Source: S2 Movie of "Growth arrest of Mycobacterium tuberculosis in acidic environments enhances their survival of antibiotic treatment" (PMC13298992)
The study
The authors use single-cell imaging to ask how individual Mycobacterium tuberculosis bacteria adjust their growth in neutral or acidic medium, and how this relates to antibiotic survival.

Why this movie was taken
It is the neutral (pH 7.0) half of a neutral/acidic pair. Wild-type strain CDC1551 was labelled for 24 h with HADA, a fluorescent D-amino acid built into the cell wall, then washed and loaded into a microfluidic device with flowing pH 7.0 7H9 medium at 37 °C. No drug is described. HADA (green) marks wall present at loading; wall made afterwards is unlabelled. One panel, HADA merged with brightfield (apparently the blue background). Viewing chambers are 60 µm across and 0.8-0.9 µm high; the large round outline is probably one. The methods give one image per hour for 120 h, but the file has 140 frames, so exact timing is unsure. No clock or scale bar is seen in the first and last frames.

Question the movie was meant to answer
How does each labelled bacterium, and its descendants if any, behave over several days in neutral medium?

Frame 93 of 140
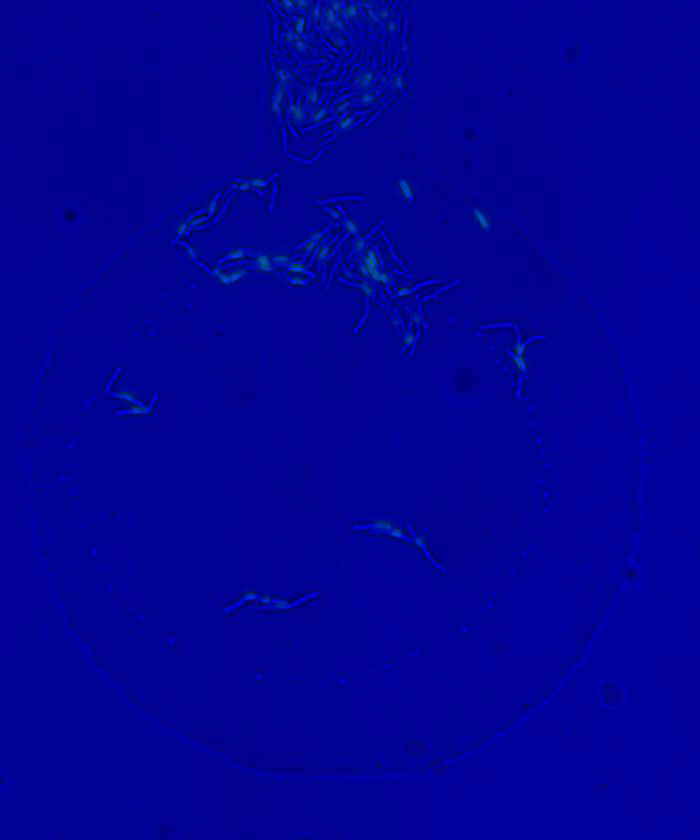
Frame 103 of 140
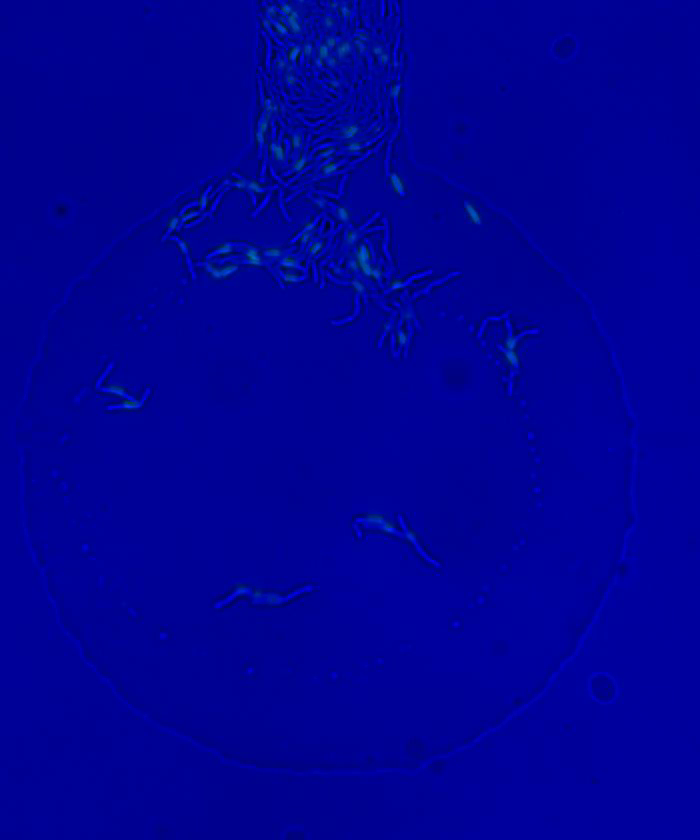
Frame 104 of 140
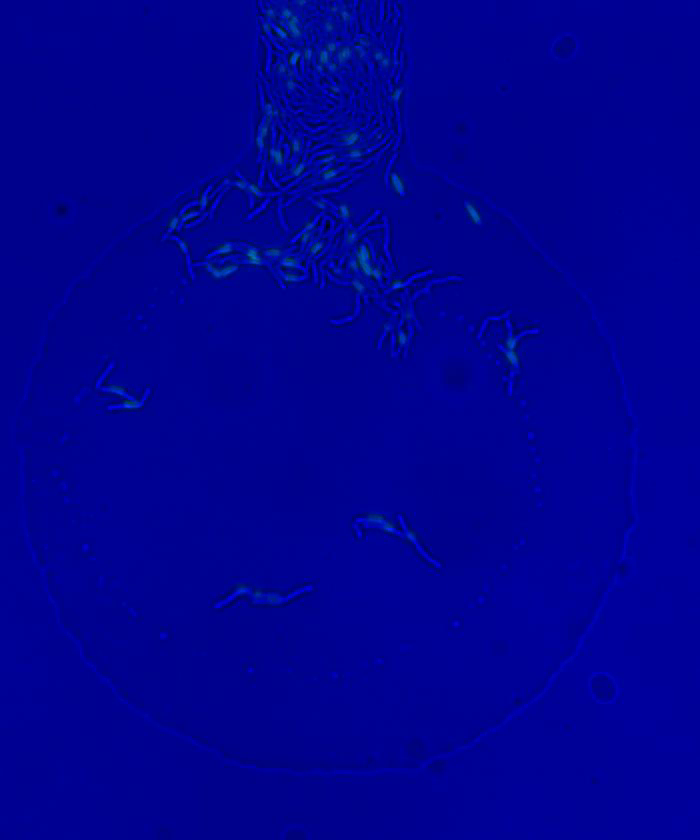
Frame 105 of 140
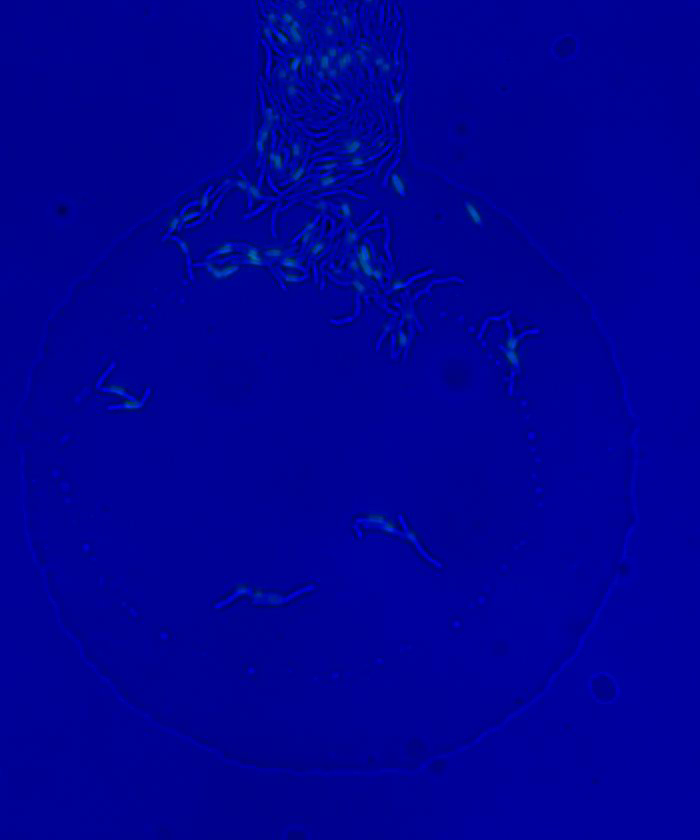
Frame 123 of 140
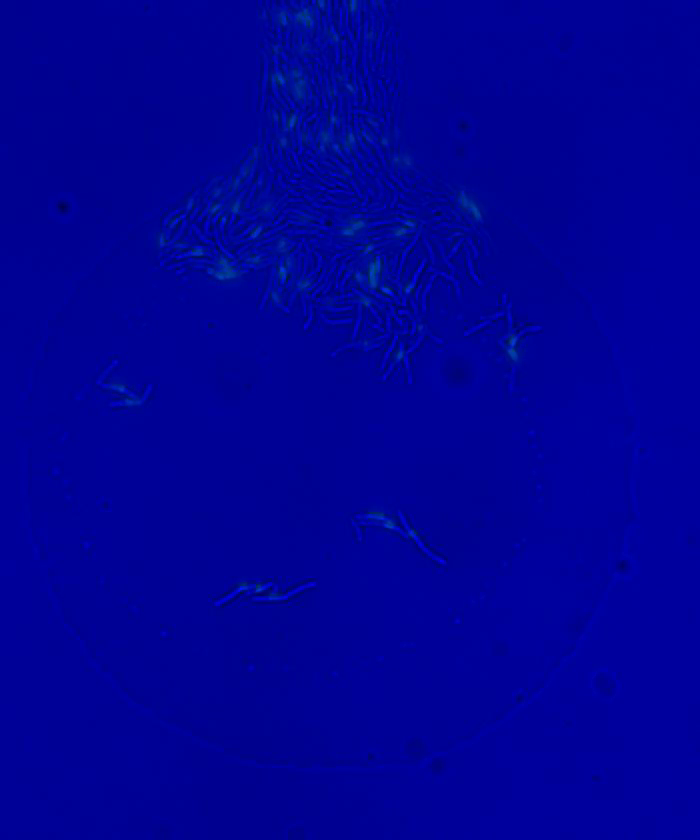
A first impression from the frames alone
Isolated lineages nearly stop lengthening while the packed population keeps expanding. Seen: the floor rod's span is about 10 µm in both frames 103 and 140, after steady earlier gains, and the left-edge pair changes little. Over the same frames the pack moves about 0.4 µm per frame and fills the upper chamber. Overlap of sisters hides some inner growth, but the outer tips also stop advancing. Inference: possible causes are nutrient uptake by the pack upstream of the isolated cells, cumulative light damage, an age effect on old poles, or a benefit of crowding. Pack advance also includes cells entering from out of view, so it is not a per-cell growth rate.

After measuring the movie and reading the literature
Some scattered tuberculosis bacteria stall beside growing crowd
In one chamber, two of four small families of tuberculosis bacteria lying apart from others stopped lengthening, one of them earlier than claimed, while a dense crowd in the same chamber probably kept growing; why they differ was not tested.

First, what is missing: no chamber without a pack, no change of light or flow, no single-cell lengths in the pack and no viability mark are available, so the cause is untested. The evidence is one chamber, one pack and four growing isolated lineages.

Summed length stops in two of the four. The floor rod grew at 1.6 px per frame in frames 70-95 and did not grow in 115-138. Its contour was still rising in 97-115, although its area was flat, so the stop is later than the first reader's frame 93. Its left tip stops and its right tip slows to a quarter. The left-edge pair flattens from about frame 80, before the stated window. The other two speak against the claim. The second floor lineage's outer tip slows but its summed contour rises at an unchanged rate, partly as overlapped sisters separate. The right-edge lineage has two stalled arms and two growing ones until the pack arrives. Stalling is therefore staggered by arm.

Pack advance includes immigration, so I measured local expansion in fixed boxes. It is positive in the neck, 0.013-0.028 per frame, and in the chamber from frame 121, 0.014-0.021, but zero at 115-121. HADA markers agree in the late chamber, yet give negative expansion in the neck on 6-8 triangles. The pack probably grows; this conflict keeps me from saying more.

Growth per unit length of all four lineages was already falling before the pack filled the mouth, and arms stalled between about frames 50 and 110. That resembles cells converting one by one to the nongrowing state the paper counts at 14% in neutral medium (Fig 1D). Starvation behind a plugged neck is the main rival, as in yeast dead-end chambers, and the floor tips' slowing near frames 95-110 fits. Against it, the neck was spanned at frame 84 with tips at full speed and the left pair slowed earlier. A stage and focus jump at 91-98 overlaps the slowing. Light alone is disfavoured because the pack is imaged in the same frames. In the acid movie two of three isolated groups grow to the end, but pH differs.

The paper reports conversion to nongrowth and mentions crowding-limited growth, without an isolated-versus-packed comparison in what I read. Supplementary Fig E was read as text only. This is a modest, partly confirmed case of known heterogeneity.

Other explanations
1. Nutrient or waste shielding by the pack in the neck (about 20%). For: floor tips slow around 95-110 as the pack reaches the chamber; known in dead-end chambers. Against: neck already spanned at frame 84 with tips at full speed to about 95; left pair slowed earlier; deep second floor lineage not clearly stopped. My rough estimate of penetration, hundreds of um for slow uptake, is inference.
2. Stage or focus event at 91-98 (about 12%). For: one floor tip stops just there, cells rearrange. Against: other arms stop before or after; S3 shifts near the same frames and 2 of 3 groups grow on.
3. Light damage or pole age (about 8%). Against: the pack is imaged in the same frames and probably expands; 2 of 3 isolated S3 groups grow to the end, at another pH. Dilution by growth could mask damage in the pack.
4. Benefit of contact or crowding (about 5%). For: late pack expansion is at or above isolates' earlier per-length rate; right-edge arms nearest the pack continue. Against: no matched comparison; isolated S3 cells grow; pack expansion was zero at 115-121.
5. Focus loss and sister overlap alone (about 10%). The floor rod keeps its contrast (0.33-0.40), but left pair and second floor lineage are affected, and the pack measures conflict in the neck.

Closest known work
Nearest: PMC13298992 (source, opened): same movie; reports growing cells converting to nongrowing in neutral medium. Left as new: only the description that 2 of 4 isolated lineages stop, arm by arm, while one pack probably expands.
PMC6624017 (opened, passages): yeast monolayers in dead-end chambers grow near the nutrient source and stop beyond it through uptake (about 400 um at 2% glucose). Differs in organism and in dense deep cells.
PMC5938360 (opened, passages): E. coli in dead-end channels slow with length; nutrient shielding considered, friction blamed in channels of 100 um and longer. Differs: here unconfined cells stop.
PMC11853077 (opened, passages): BCG and M. smegmatis on a chip; no isolated-versus-packed growth comparison in passages read.
PMC13059767 (abstract only): nutrient gradients by uptake in slow flow.

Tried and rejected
End-to-end span of the largest component failed when the floor rod's halves separated. HADA-marker tracking left 5 points over 113-138 and negative neck expansion; displacement was preferred, but this conflict is unresolved. Pack texture area (48,662 to 74,140 px2, frames 115-139) includes inflow and gap filling, so it was not used as growth. Kymographs for left-inner and right-right lost the cell, as did the lower tip of the second floor lineage after 123. Right-edge contour after about 120 is contaminated by pack and focus. Literature searches on contact benefit, phototoxicity, cords and pole growth gave no closer match.

